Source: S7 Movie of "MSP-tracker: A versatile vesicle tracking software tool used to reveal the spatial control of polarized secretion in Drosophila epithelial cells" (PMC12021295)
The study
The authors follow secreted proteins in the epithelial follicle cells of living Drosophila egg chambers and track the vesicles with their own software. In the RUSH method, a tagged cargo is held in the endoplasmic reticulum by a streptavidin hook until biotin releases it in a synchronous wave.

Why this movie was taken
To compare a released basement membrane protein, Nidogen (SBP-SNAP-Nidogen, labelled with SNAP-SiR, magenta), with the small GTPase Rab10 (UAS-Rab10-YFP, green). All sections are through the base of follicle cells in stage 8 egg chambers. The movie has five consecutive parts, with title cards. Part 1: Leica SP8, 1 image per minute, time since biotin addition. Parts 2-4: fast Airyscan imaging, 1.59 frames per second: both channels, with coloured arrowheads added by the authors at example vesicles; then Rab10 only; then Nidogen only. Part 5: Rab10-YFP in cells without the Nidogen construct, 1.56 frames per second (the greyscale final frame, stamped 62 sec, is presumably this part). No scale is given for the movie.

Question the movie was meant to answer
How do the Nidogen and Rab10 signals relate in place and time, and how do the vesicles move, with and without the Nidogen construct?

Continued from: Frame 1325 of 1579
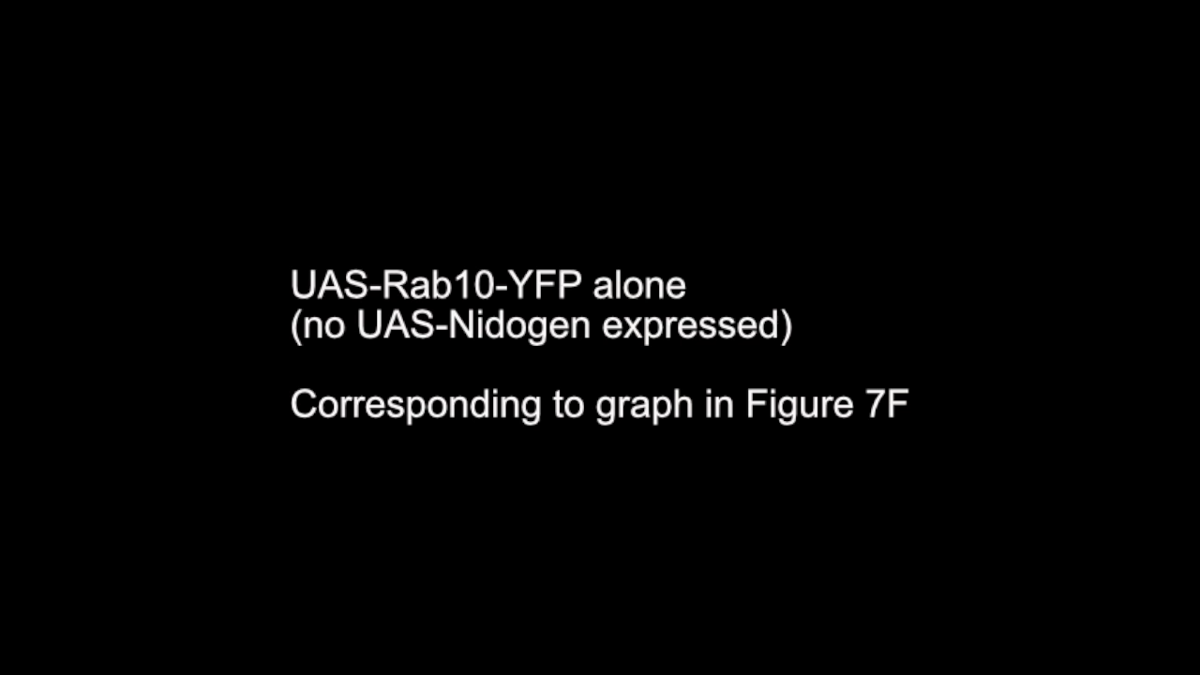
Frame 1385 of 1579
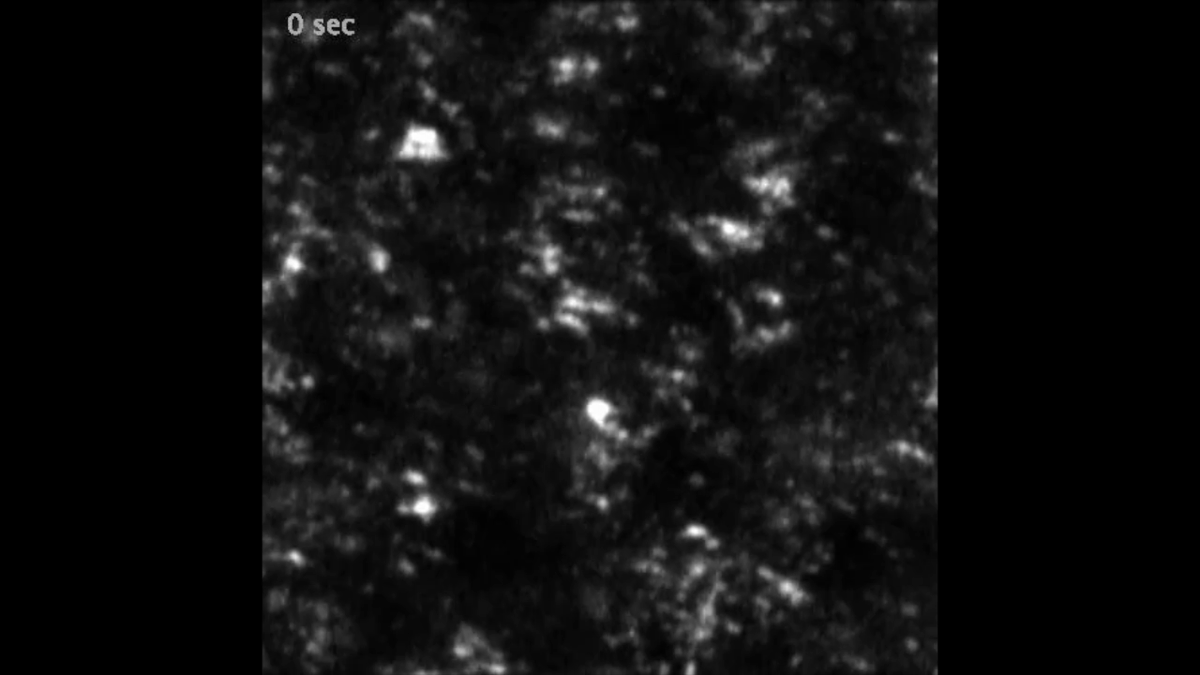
Rab10 still gathers on discrete basal membranes in follicle cells without the tagged Nidogen, so the cells' ordinary traffic, probably their own basement membrane proteins among it, is enough to support these compartments. Rab10 again forms compact bright puncta, looser groups of small puncta and short bars, and a weak scatter between them. Several groups resemble the earlier hubs. One is an open arc of puncta, as might be seen if Rab10 lined the rim of a Golgi unit, but no Golgi marker is shown.

Elongated Rab10 membranes are present too. Many bars lie roughly parallel, while a longer thin line in one group runs steeply across that direction, so tubules or tracks need not all share one axis. One very bright compartment has flat edges, as a cluster of packed membranes might.

The clock is at 0 s, so this shows that the Rab10 compartments do not depend on the extra Nidogen, but not yet whether they move in the same way.

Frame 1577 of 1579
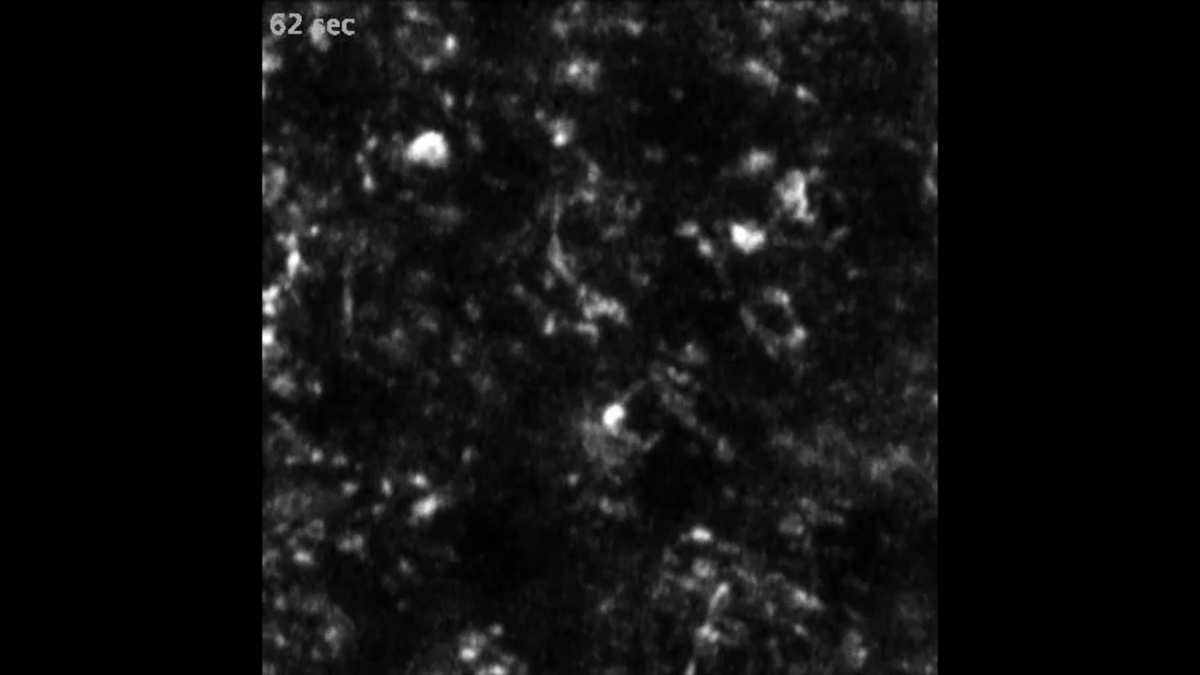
Without the tagged Nidogen, Rab10 still occupies anchored hubs while the membrane around them is remodelled, so ordinary traffic is enough to drive these dynamics. Most large hubs hold their places for 62 s, but one changes markedly: a punctum beside it lengthens by 31 s, forms a curved tubule joined to the hub at 42-52 s, then thins by 62 s. Membrane drawn out by motors along a microtubule would probably look like this, though carriers in file or a slight tilt into focus could too. A separate thin line appears by about 40 s and persists, and a fine extension leaves a bright compartment at 62 s. Another hub loses its side extension, leaving a compact body and small separate puncta, as fission might do. The open arc closes into a nearly complete ring.

The Rab10 pattern is steadier here than in cells with the Nidogen construct: about a fifth of it is replaced in 15 s, against nearly half there. Fewer fast carriers, or a section richer in hubs and at another depth, would both do this, so it does not prove that extra Nidogen speeds Rab10 up. Tubules also seem more prominent, but expression or depth could explain that. This field shows no runs as clear as the marked ones in the two-channel series.

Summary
Follicle cells make basement membrane proteins and send them toward their basal and lateral surfaces, a route that earlier work links to Rab10. One minute after biotin, Nidogen already sat in Rab10-poor clusters, probably protein that had escaped the hook earlier, while over half of the Rab10 dots had only weak Nidogen. From 9 to 16 min, Rab10 dots already in place filled with Nidogen; dots followed from 6 to 16 min gained about threefold while their Rab10 rose by about a third. Nidogen in puncta peaked at 16-18 min and fell to about an eighth by 45 min, while Rab10 dots largely remained. Secretion is the likeliest cause of this clearing, with apical drift and dye bleaching as possible contributors; deposition was not seen.

On the seconds scale, Nidogen stations stayed anchored for 93 s, reshaping slightly, while small carriers ran between them. One carrier bearing both markers joined a stationary Nidogen spot near 58 s. One Rab10 hub brightened abruptly near 88 s. Without the Nidogen construct, Rab10 still formed lasting hubs, and a tubule appeared joined to one at 42-52 s.

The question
Largely answered with the Nidogen construct, partly without it. Place and time: Nidogen fills standing Rab10 compartments from about 9 min, then declines while Rab10 remains (frames 49-377). The two-channel series shows the same field as the single-channel parts, at 31-62 s of their clocks; it lasts about 31 s, since its stamp counts images. Stations hold more Rab10 than their surroundings on average, but the brightest Rab10 lies elsewhere. Movement: the vesicles marked by the authors run about 3-4 µm at roughly 0.6-1 µm/s when Rab10-only, and about 4 µm when double-positive, some at 0.6 µm/s and some slowed by pauses; in the clearest run both signals move together (502-601). Rab10 turns over faster than Nidogen (665-1321). Without the construct the Rab10 pattern is steadier, about a fifth replaced in 15 s against nearly half (1385-1577), but depth and expression may differ. Unbiased speeds, overall directions and a causal effect of Nidogen remain unresolved; the authors' tracks are needed.

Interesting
1. Rab10 compartments precede the cargo wave, fill with it and outlast it. The timing matches Nidogen filling the Golgi in the same study's marker movies, so they are probably at or beside the trans-Golgi and serve continuous traffic that Nidogen joins. I am confident of the order and filling, less of the identity. Test: endogenously tagged Rab10 with a trans-Golgi marker and a second basement membrane cargo, plus a no-biotin control for leaked Nidogen.

2. A carrier with both markers joins a stationary Nidogen spot, whose Nidogen signal about doubles. Basal traffic may include exchange between compartments, not only one-way export. The arrival is clear, fusion is not. Test: photoconvert or bleach single stations and follow recovery, with fast volume imaging.

3. Rab10 jumps in brightness at an anchored hub near 88 s, and without the construct a curved tubule seems joined to a hub. Hubs may receive and release membrane as carriers or tubules along microtubules. The shapes are moderately sure, the mechanism is a guess, since focus could mimic both. Test: microtubule co-imaging, colchicine, and kinesin knockdown, with Rab10 expression matched.

